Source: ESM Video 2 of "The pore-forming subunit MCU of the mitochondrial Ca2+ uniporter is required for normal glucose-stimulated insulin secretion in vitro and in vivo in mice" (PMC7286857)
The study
The authors delete Mcu, which encodes the pore-forming subunit of the mitochondrial calcium uniporter, selectively in mouse beta cells (Ins1Cre; knockout, KO), and test what this does to calcium, ATP, insulin secretion and glucose tolerance. Controls (WT) carry floxed Mcu without Cre.

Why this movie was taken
It compares mitochondrial calcium in live whole islets from 8-10-week-old males. Left panel WT, right panel KO. Islets were infected with adenovirus carrying R-GECO, a mitochondrially targeted calcium sensor (grey, brighter when mitochondrial calcium rises). Spinning-disk imaging, 10x objective. Labels give the solution: 3G = 3 mmol/l glucose; then 17 mmol/l glucose, 17 mmol/l glucose with diazoxide (Diaz, opens ATP-sensitive potassium channels), and finally 20 mmol/l KCl (depolarises cells) with diazoxide. Stated capture rate 0.5 Hz; the matching figure analyses times up to 1500 s, with changes near 300, 900 and 1200 s. No clock is printed and many frames are duplicates, so exact frame timing is unsure. Scale bar 50 µm.

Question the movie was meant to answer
How does mitochondrial calcium behave in WT and KO islets as the solution is changed?

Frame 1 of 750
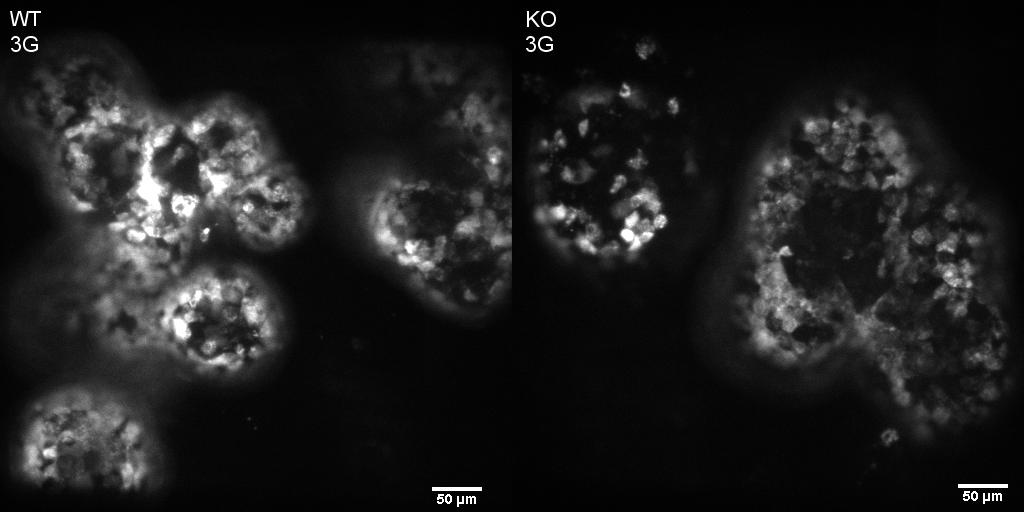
These are whole mouse islets, each a ball of mostly beta cells coupled by gap junctions, with alpha and other endocrine cells concentrated toward the rim. When glucose rises, beta-cell metabolism raises ATP/ADP, ATP-sensitive potassium channels close, the membrane depolarises and calcium enters through voltage-gated channels. Mitochondria then take up some of that calcium, driven by their inner-membrane potential, classically through the MCU pore, and matrix calcium is thought to stimulate dehydrogenases and so ATP synthesis. The experiment asks how much of this uptake survives without Mcu. The later diazoxide and KCl steps separate glucose metabolism from electrical calcium entry.

At 3 mmol/l glucose, most beta cells should be electrically quiet with low matrix calcium, so this frame serves as the baseline; one frame cannot show whether calcium is steady. R-GECO marks individual cells in both genotypes, and some show a bright ring around a dark centre, as expected for mitochondria surrounding a nucleus. Labelled cells lie mainly in the outer layers, and the dark cores probably reflect poor virus penetration rather than low calcium. Sensor expression also varies from cell to cell, so the brighter WT clusters do not establish higher resting calcium than in KO; each islet's change from its own baseline is what matters. Some labelled rim cells may be non-beta cells that retain Mcu even in KO islets.

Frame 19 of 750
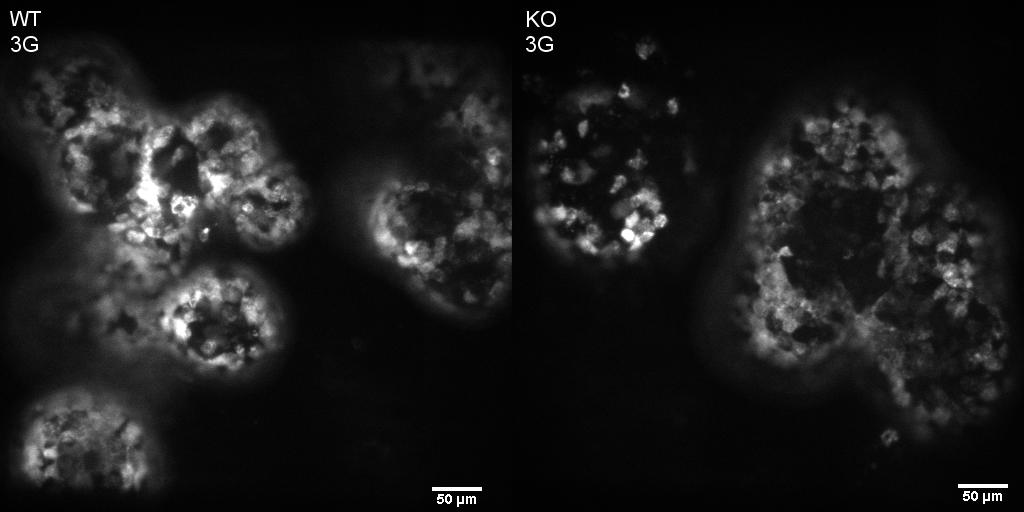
At 3 mmol/l glucose, both genotypes hold a quiet mitochondrial calcium baseline. No cell flashes, no wave crosses an islet, and the same cells stay brightest throughout. This fits beta cells whose ATP-sensitive potassium channels are mostly open, keeping the membrane too negative for voltage-gated calcium entry. From other work, MCU is largely held shut by its MICU1/MICU2 gatekeepers when cytosolic calcium is low, so a WT islet at rest would be expected to behave much like one lacking the pore. The similar quiet therefore says little about whether Mcu matters; that needs a calcium load.

R-GECO dims slightly in both genotypes, most noticeably in the brightest WT clusters. Because the fading is gradual and widespread, photobleaching is more likely than calcium leaving the matrix, though a small settling of resting calcium cannot be excluded. Later responses should be judged against this downward drift.

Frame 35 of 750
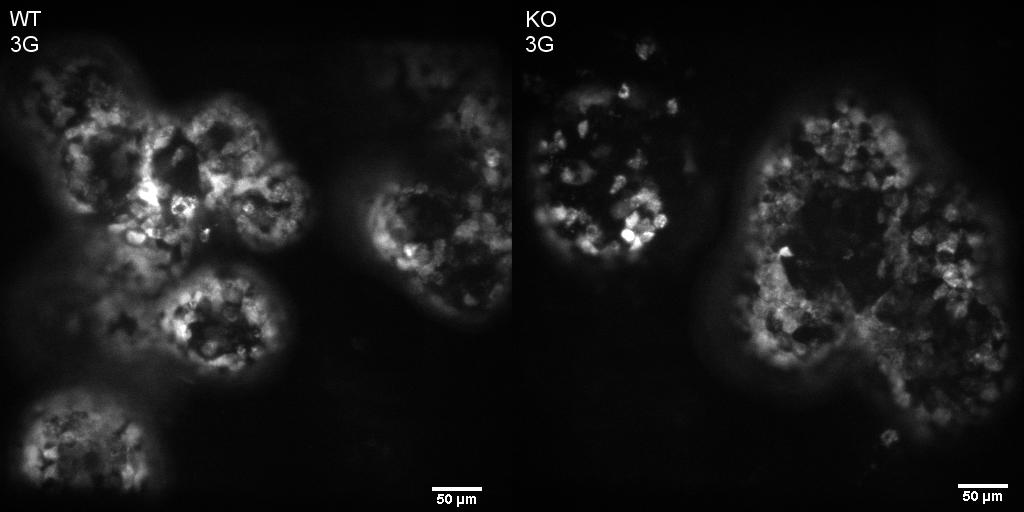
Both genotypes remain at rest as islets in 3 mmol/l glucose: no group of neighbouring cells shows a coordinated rise in mitochondrial calcium. The gap-junction-coupled beta cells therefore show no sign of shared bursts of calcium entry, as expected while ATP-sensitive potassium channels hold the membrane negative.

A few single cells do load calcium. In KO, one small cell at the inner edge of the large islet's lower lobe gains about a third, and another on that lobe's outer flank nearly doubles; in WT, a compact cell at the lower edge of the joined islets begins to climb. Rises confined to one cell cannot come from focus or bleaching. They may be alpha cells, a type active at low glucose, or stressed cells leaking calcium. In the KO islets this hints that some cells can still load their mitochondria, perhaps because they are not beta cells and keep Mcu.

Elsewhere R-GECO keeps fading in WT, by roughly a seventh, but hardly at all in KO. Within each genotype the fade is shared by separate islets, so bleaching or a recording effect fits better than calcium leaving the matrix.

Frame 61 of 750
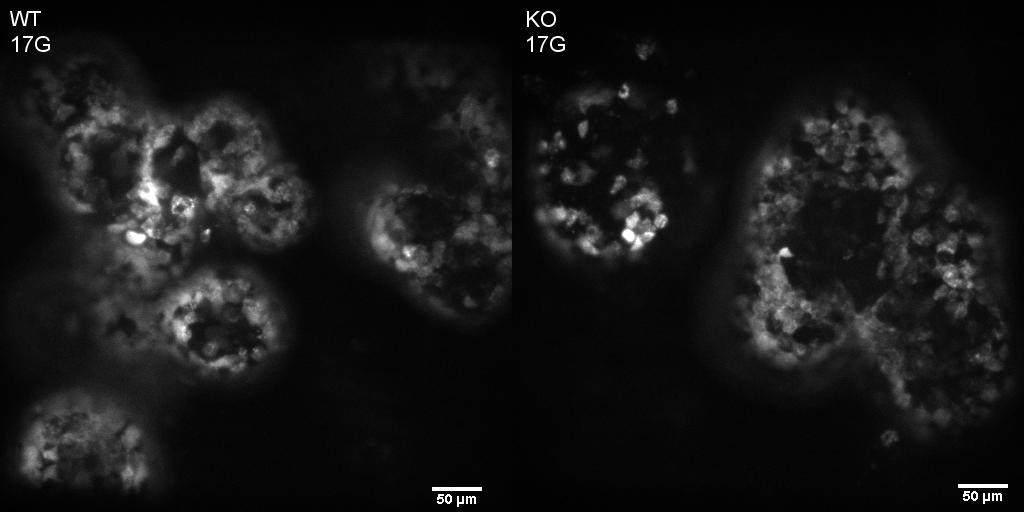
Both genotypes have just been switched to 17 mmol/l glucose, but the islets do not yet show a shared mitochondrial calcium rise. A lag is expected: the solution must reach the cells, and glucose must enter through GLUT2, be phosphorylated by glucokinase and raise ATP/ADP before enough ATP-sensitive potassium channels close for calcium to enter. In islets in tissue slices, the first cells answered glucose after a median of 93 s (PMC3554663). The genotypes still cannot be compared on uptake.

Single cells act on their own. The compact WT cell at the lower edge of the joined islets climbs while the label still reads 3 mmol/l glucose and stays high, as its neighbours fade. In KO, the two cells that had loaded peak shortly before the switch and then fall: the outer-flank one has returned almost to its starting level, while the inner-edge one has only begun to drop. Because these events start before the switch and do not spread, they are not glucose responses. Their slow rise and fall fits matrix calcium loading and then being extruded, but the sensor cannot identify the cell types.

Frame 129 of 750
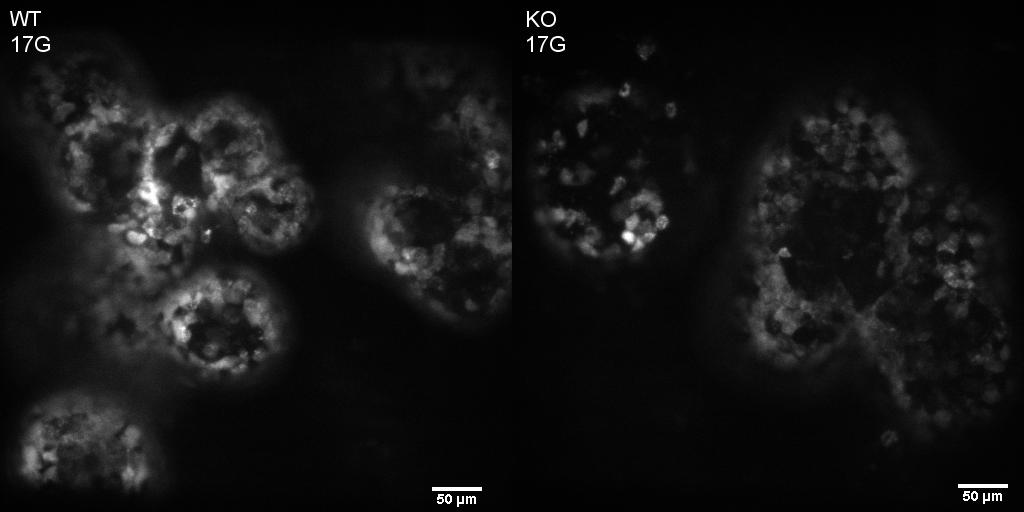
Neither genotype has answered 17 mmol/l glucose with a mitochondrial calcium rise yet. WT islets hold an almost flat R-GECO signal, including the rim of the separate round islet, so matrix calcium there is steady while glucose metabolism is presumably still building toward closure of ATP-sensitive potassium channels.

KO islets dim by about a third, but this does not mark a genotype difference in calcium handling. The separate small and large islets, and even the haze between them, fade by the same fraction and share the same small steps up and down. Matrix calcium in uncoupled islets would hardly move in such lockstep; a change in illumination or detection across the whole KO field is far more likely. A slow shared change in matrix pH could also contribute, though it would not explain the abrupt steps. The practical result is a lowered KO baseline, against which later KO rises must be judged.

The compact WT cell that rose before the switch now dims, as do the two KO cells that had loaded, so all three loads were temporary and separate from the islet response.

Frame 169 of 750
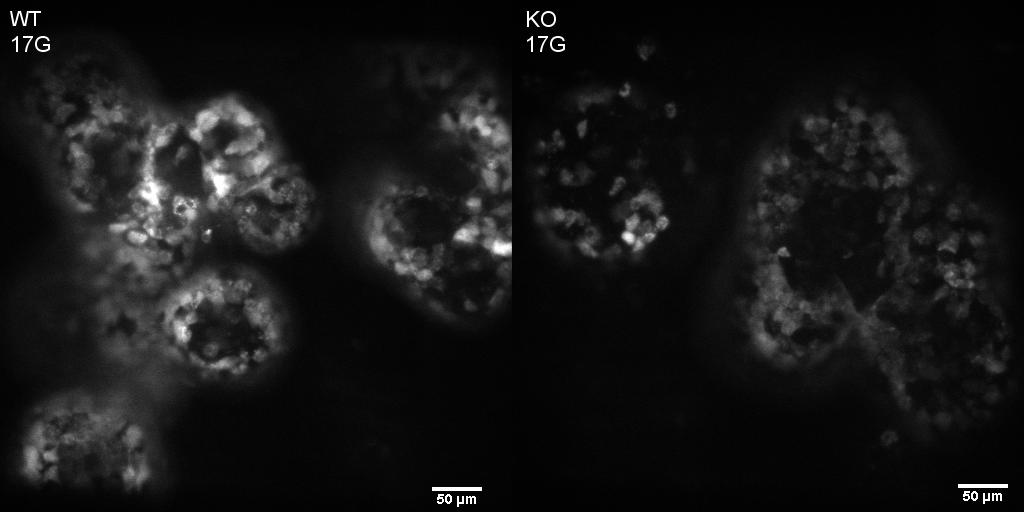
WT beta cells now load their mitochondria with calcium, group by group. In the islet at the right edge, a patch of cells brightens first and keeps climbing, with cells farther up the same islet joining in. Later, most cells of the upper-right lobe in the joined cluster brighten almost together, while the small lobe touching it stays unchanged. This pattern suggests that each electrically coupled group fires once enough of its ATP-sensitive potassium channels close; the touching lobe is probably a separate islet, poorly coupled to its neighbour or still below threshold. The sustained climb fits MCU uptake outpacing sodium–calcium extrusion during calcium entry.

Such strong, local rises are harder to attribute to bleaching, focus or matrix alkalinisation. In KO, the shared fade has stopped, and a few cells on the outer flank of the large islet's lower lobe and in the adjoining islet are only starting to gain signal at the end. The KO islets as a whole lag the first WT groups by some 20–40 s. A later start could mean later depolarisation as well as slower uptake, so it does not by itself show loss of MCU-dependent uptake.

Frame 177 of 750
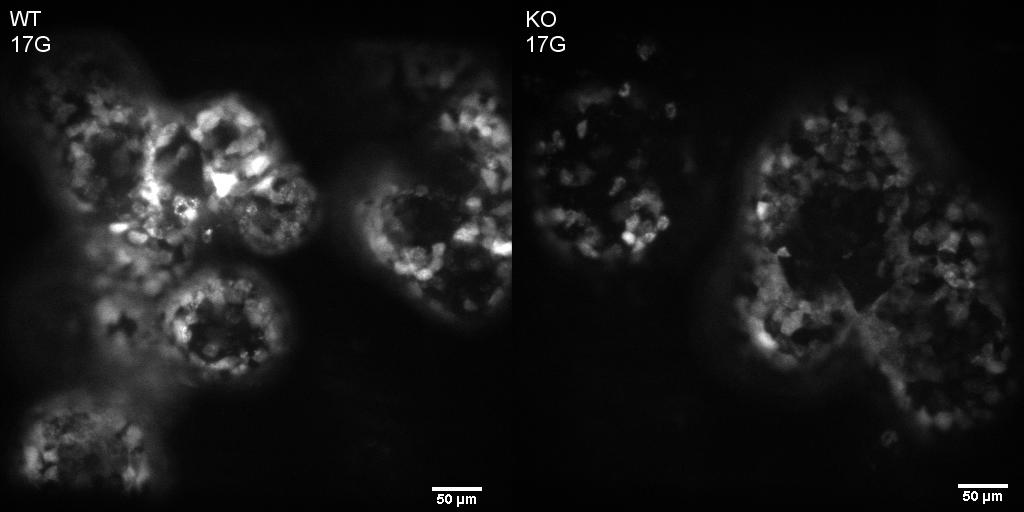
KO cells now clearly raise their mitochondrial calcium signal. On the outer flank of the large KO islet, a patch in the lower lobe brightens first, cells farther up the same side follow, and several cells double or more; the adjoining right-hand islet gains too, by about a third, while the top of the large islet rises less. These cells have probably depolarised in 17 mmol/l glucose, with calcium reaching the matrix despite Mcu deletion. Incomplete recombination, non-beta cells that keep Mcu, or an MCU-independent route could each explain it. The smaller KO islet in the same field does not change at all, which argues against focus or illumination; matrix alkalinisation remains possible.

WT loading keeps recruiting cells: those where the upper-right lobe meets the small lobe intensify, one cell on the small lobe's near border joins, and deeper, out-of-focus cells at lower left brighten. Most of the small lobe still does not follow, consistent with weak coupling.

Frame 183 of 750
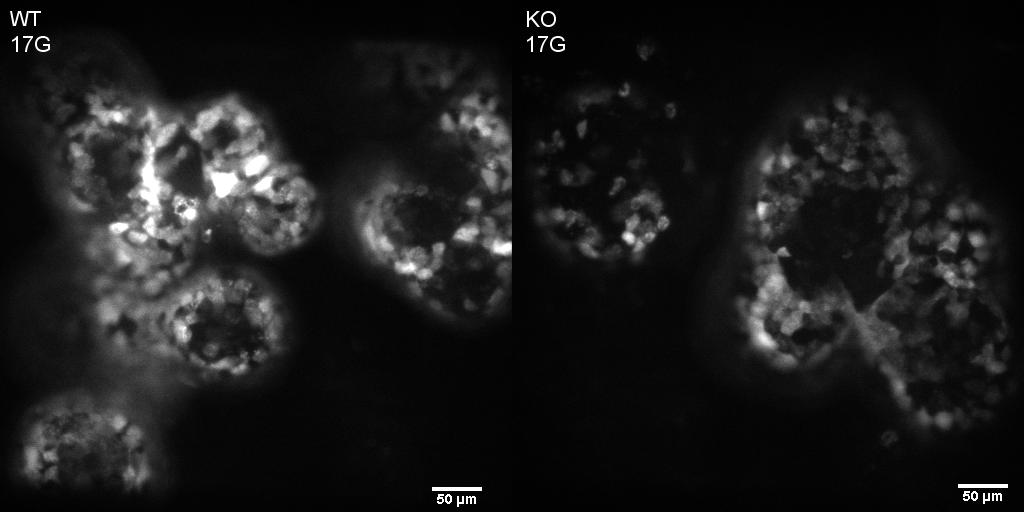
Glucose now drives mitochondrial calcium loading in the lagging WT groups. The small lobe, largely unresponsive until now, brightens across most of its labelled cells, and cells of the adjoining upper-left lobe and the band beside it follow. The already loaded upper-right lobe stays bright, so matrix calcium there is being held up while its neighbours catch up. My earlier weak-coupling reading of the small lobe now needs softening: it may simply have crossed its depolarisation threshold later, and its delayed rise cannot show whether current spread from next door.

The KO response also widens, as more cells of the lower lobe brighten and cells in the upper part of the adjoining right-hand islet gain signal, while the smaller KO islet hardly changes. Such broad recruitment makes scattered non-beta cells a less satisfying explanation. Residual MCU from incomplete recombination, another uptake route or glucose-induced matrix alkalinisation all remain possible, so a brighter KO sensor is not yet proof of MCU-independent calcium uptake.

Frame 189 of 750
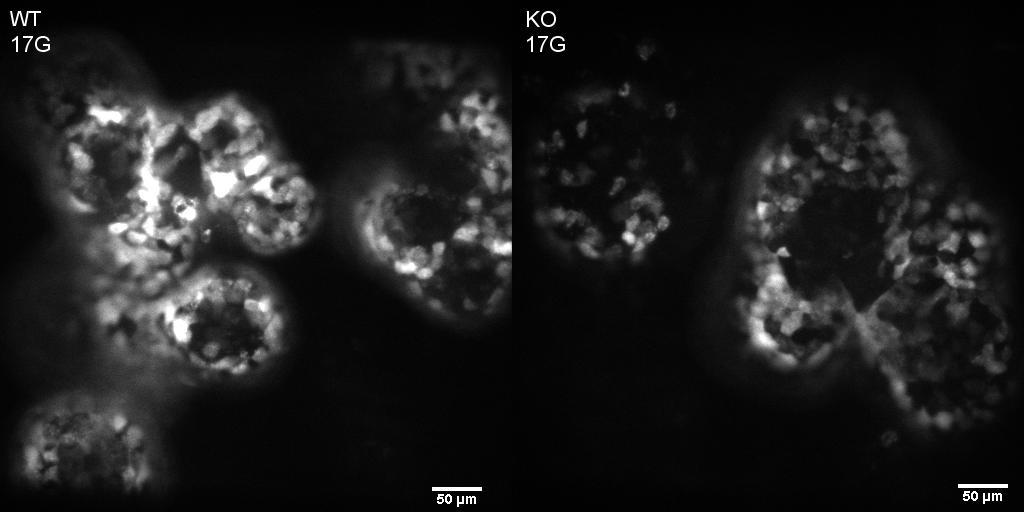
Glucose-driven loading now reaches further lagging WT groups, though the islet at lower left still stays near its resting level. In the upper-left lobe, cells along the top and outer flank brighten. Cells on the left rim of the separate round islet rise steeply, followed by a few on its opposite side, giving it its first clear response. The small lobe climbs further and the upper-right lobe stays loaded. Because these groups share the solution but respond at different times, each probably reaches its own threshold for calcium entry. Within the round islet, some cells rise far more than their neighbours, perhaps because of differences in calcium entry, MCU uptake or sensor level.

The KO response also spreads, to the upper right flank of the large islet and more cells of the right-hand islet, while the smaller KO islet stays flat. The KO cells are dimmer, but measured from the level just before its own rise, most of the large KO islet has nearly doubled, as the early WT lobes have. The dimmer KO signal therefore does not establish weaker uptake: the starting level, sensor expression, near-saturated WT cells and matrix pH all affect the comparison.

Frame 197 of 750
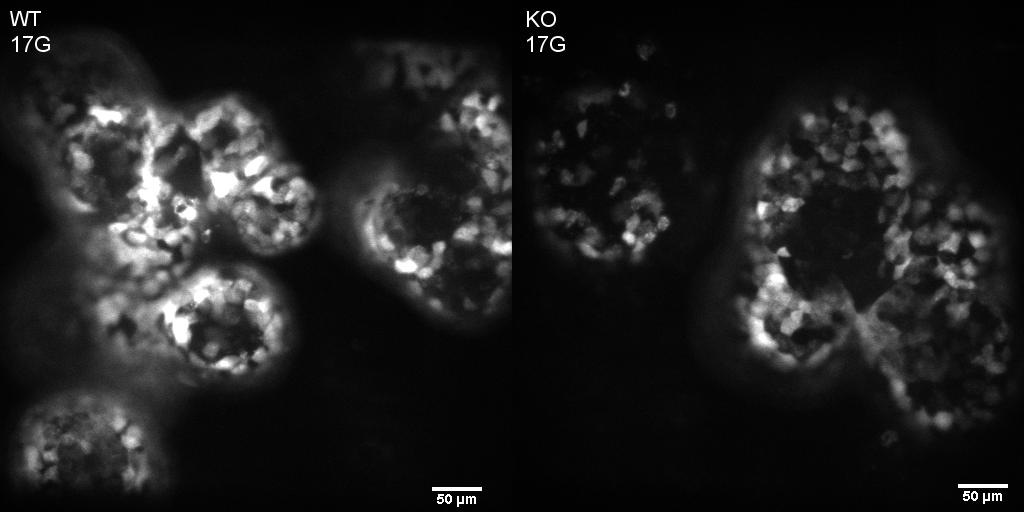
The separate round WT islet now recruits most of its labelled rim into mitochondrial calcium loading. Cells on its upper-left rim intensify first, beside those that rose earlier, and the right flank and lower rim follow. This order suggests that the early cells were not isolated responders: gap-junction current may have helped bring neighbours to threshold, although each cell closing its own ATP-sensitive potassium channels at a slightly different time would look similar. The early cells stay bright as others join, so calcium uptake is at least keeping pace with extrusion. The neighbouring small lobe also gains signal, the upper-right lobe remains loaded, and the first cells on the upper-right flank of the lower-left islet begin to brighten.

In KO, the lower lobe gains about a tenth more and the upper right flank of the large islet clearly more, with individual cells there doubling, while the smaller islet stays nearly flat. One cell on the inner left side of the large islet rises and falls within seconds, showing that matrix calcium in at least some KO cells can move quickly in both directions. The route that carries it is not shown.

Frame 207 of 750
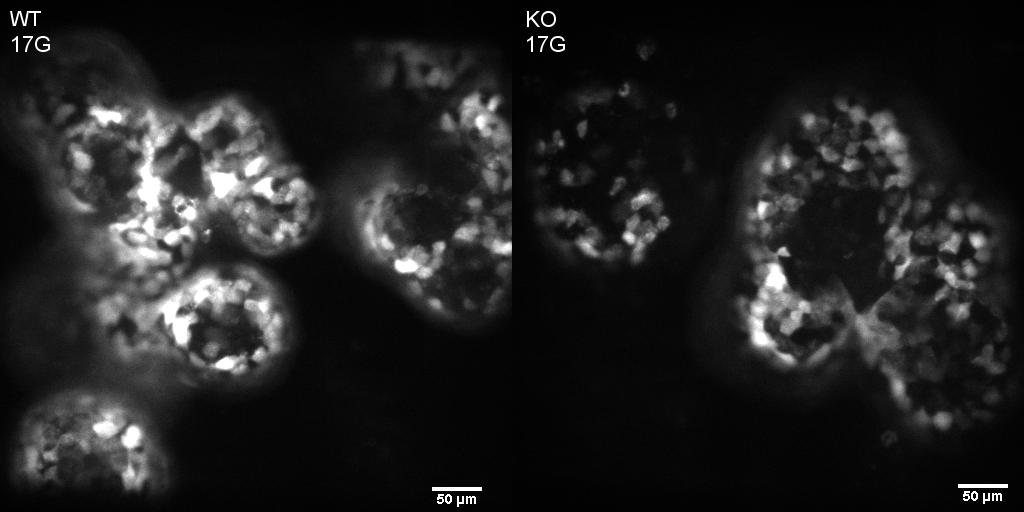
The WT islet at the lower left now loads its mitochondria with calcium, the last of the WT islets to do so clearly. The cell on its upper-right flank that was already climbing brightens steeply to the top of the display range and stays there, and its inner neighbour follows several seconds later. This offset suggests that each cell sets its own balance of calcium entry, MCU uptake and sodium–calcium extrusion, even if gap-junction current helped the second reach threshold. Most other labelled cells in this islet have gained only a little. Elsewhere in WT, a few cells of the central band and the lower rim of the round islet gain signal, while the loaded groups stay bright.

In KO, the smaller islet, flat until now, begins to respond: a cell in its lower-right cluster more than doubles and one at its lower left roughly doubles, while some neighbours hardly change. Such selective rises point to calcium loading rather than focus. Its late start mirrors the late WT islet, so staggered timing is a property of both genotypes. In the large KO islet, a cell at the inner edge of the lower lobe brightens further.

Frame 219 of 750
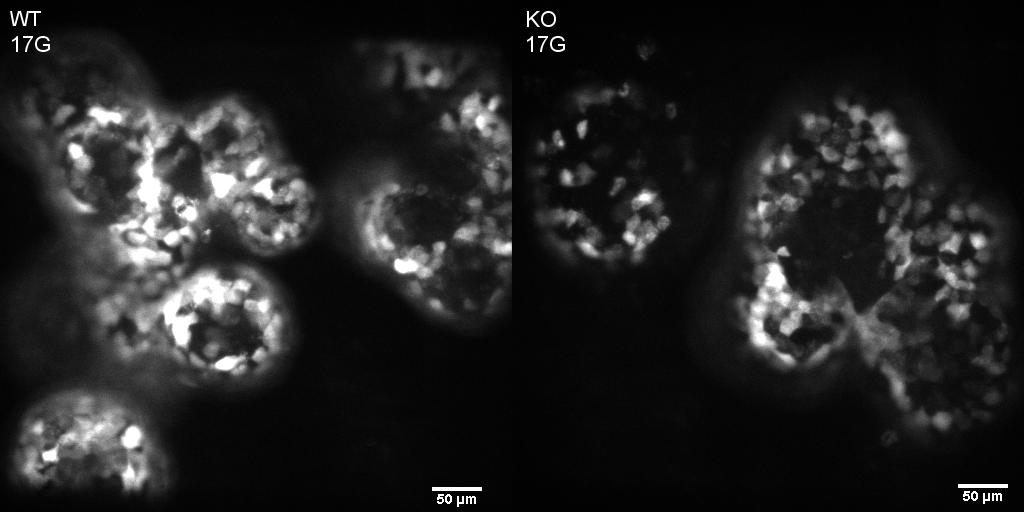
The lower-left WT islet now shares in the glucose response. Its labelled cells brighten broadly, and one on the left inner side loads strongly. Some loads come as brief surges: the inner neighbour on the upper-right side overshoots, drops within seconds and then climbs back, while cells on the lower-right rim flare for several seconds before settling lower. The flank cell above them stays bright. Such fast, local falls are not bleaching. Calcium entry into those cells probably paused, letting sodium–calcium exchange lower matrix calcium until entry resumed. The round islet's upper rim gains further, and most other WT groups stay loaded, so uptake there still at least matches extrusion.

In KO, the smaller islet is now broadly recruited: several separate cells rise two- to threefold and hold it, and one in its lower-right cluster flares before settling at a level still more than twice its starting value. Selective gains of this size are hard to blame on focus, although matrix pH, residual MCU or another uptake route could each contribute. The large KO islet's lower lobe gains a few per cent more and is reaching its peak.

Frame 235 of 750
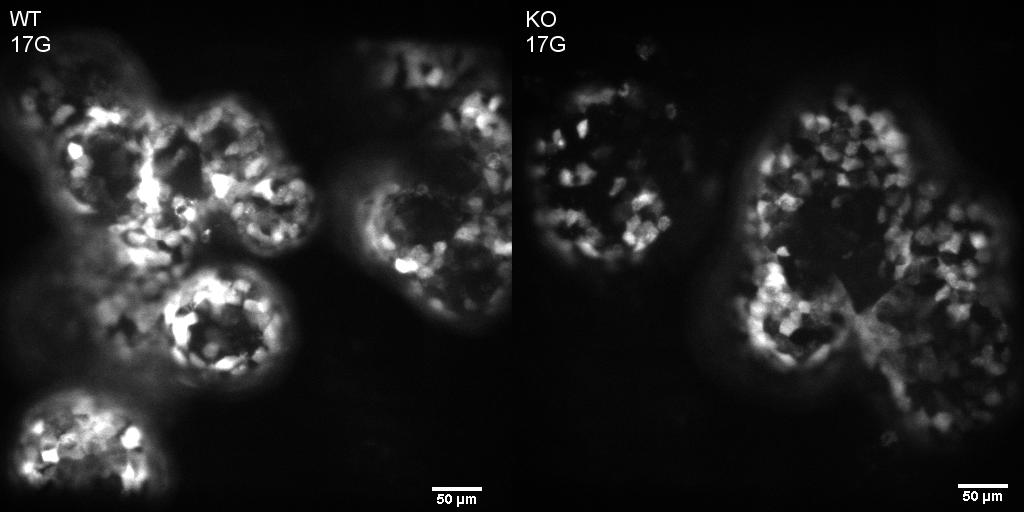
The glucose response is passing its peak in most groups of both genotypes. Most WT groups keep their mitochondria loaded, but the R-GECO signal eases by roughly 5–10% in the small and upper-right lobes, the central band and the round islet. Matrix calcium there may be approaching a balance between MCU uptake and sodium–calcium extrusion after an initial surge of calcium entry. Such a shallow, shared decline could also be bleaching.

The lower-left WT islet still adds responders: a cell on its left rim brightens and holds, while the two strongly loaded cells stay bright. This rise against the general drift suggests that individual cells are still reaching threshold for calcium entry.

KO behaves alike. The large islet's lower lobe eases by about 5%, but two cells in the upper part of the same islet roughly double, and the smaller islet gains a further 8–9%. Late recruitment of single cells against a shared decline is therefore seen with and without Mcu. With most groups of both genotypes declining only gently, this stretch reveals no clear difference in how fast mitochondria clear calcium.

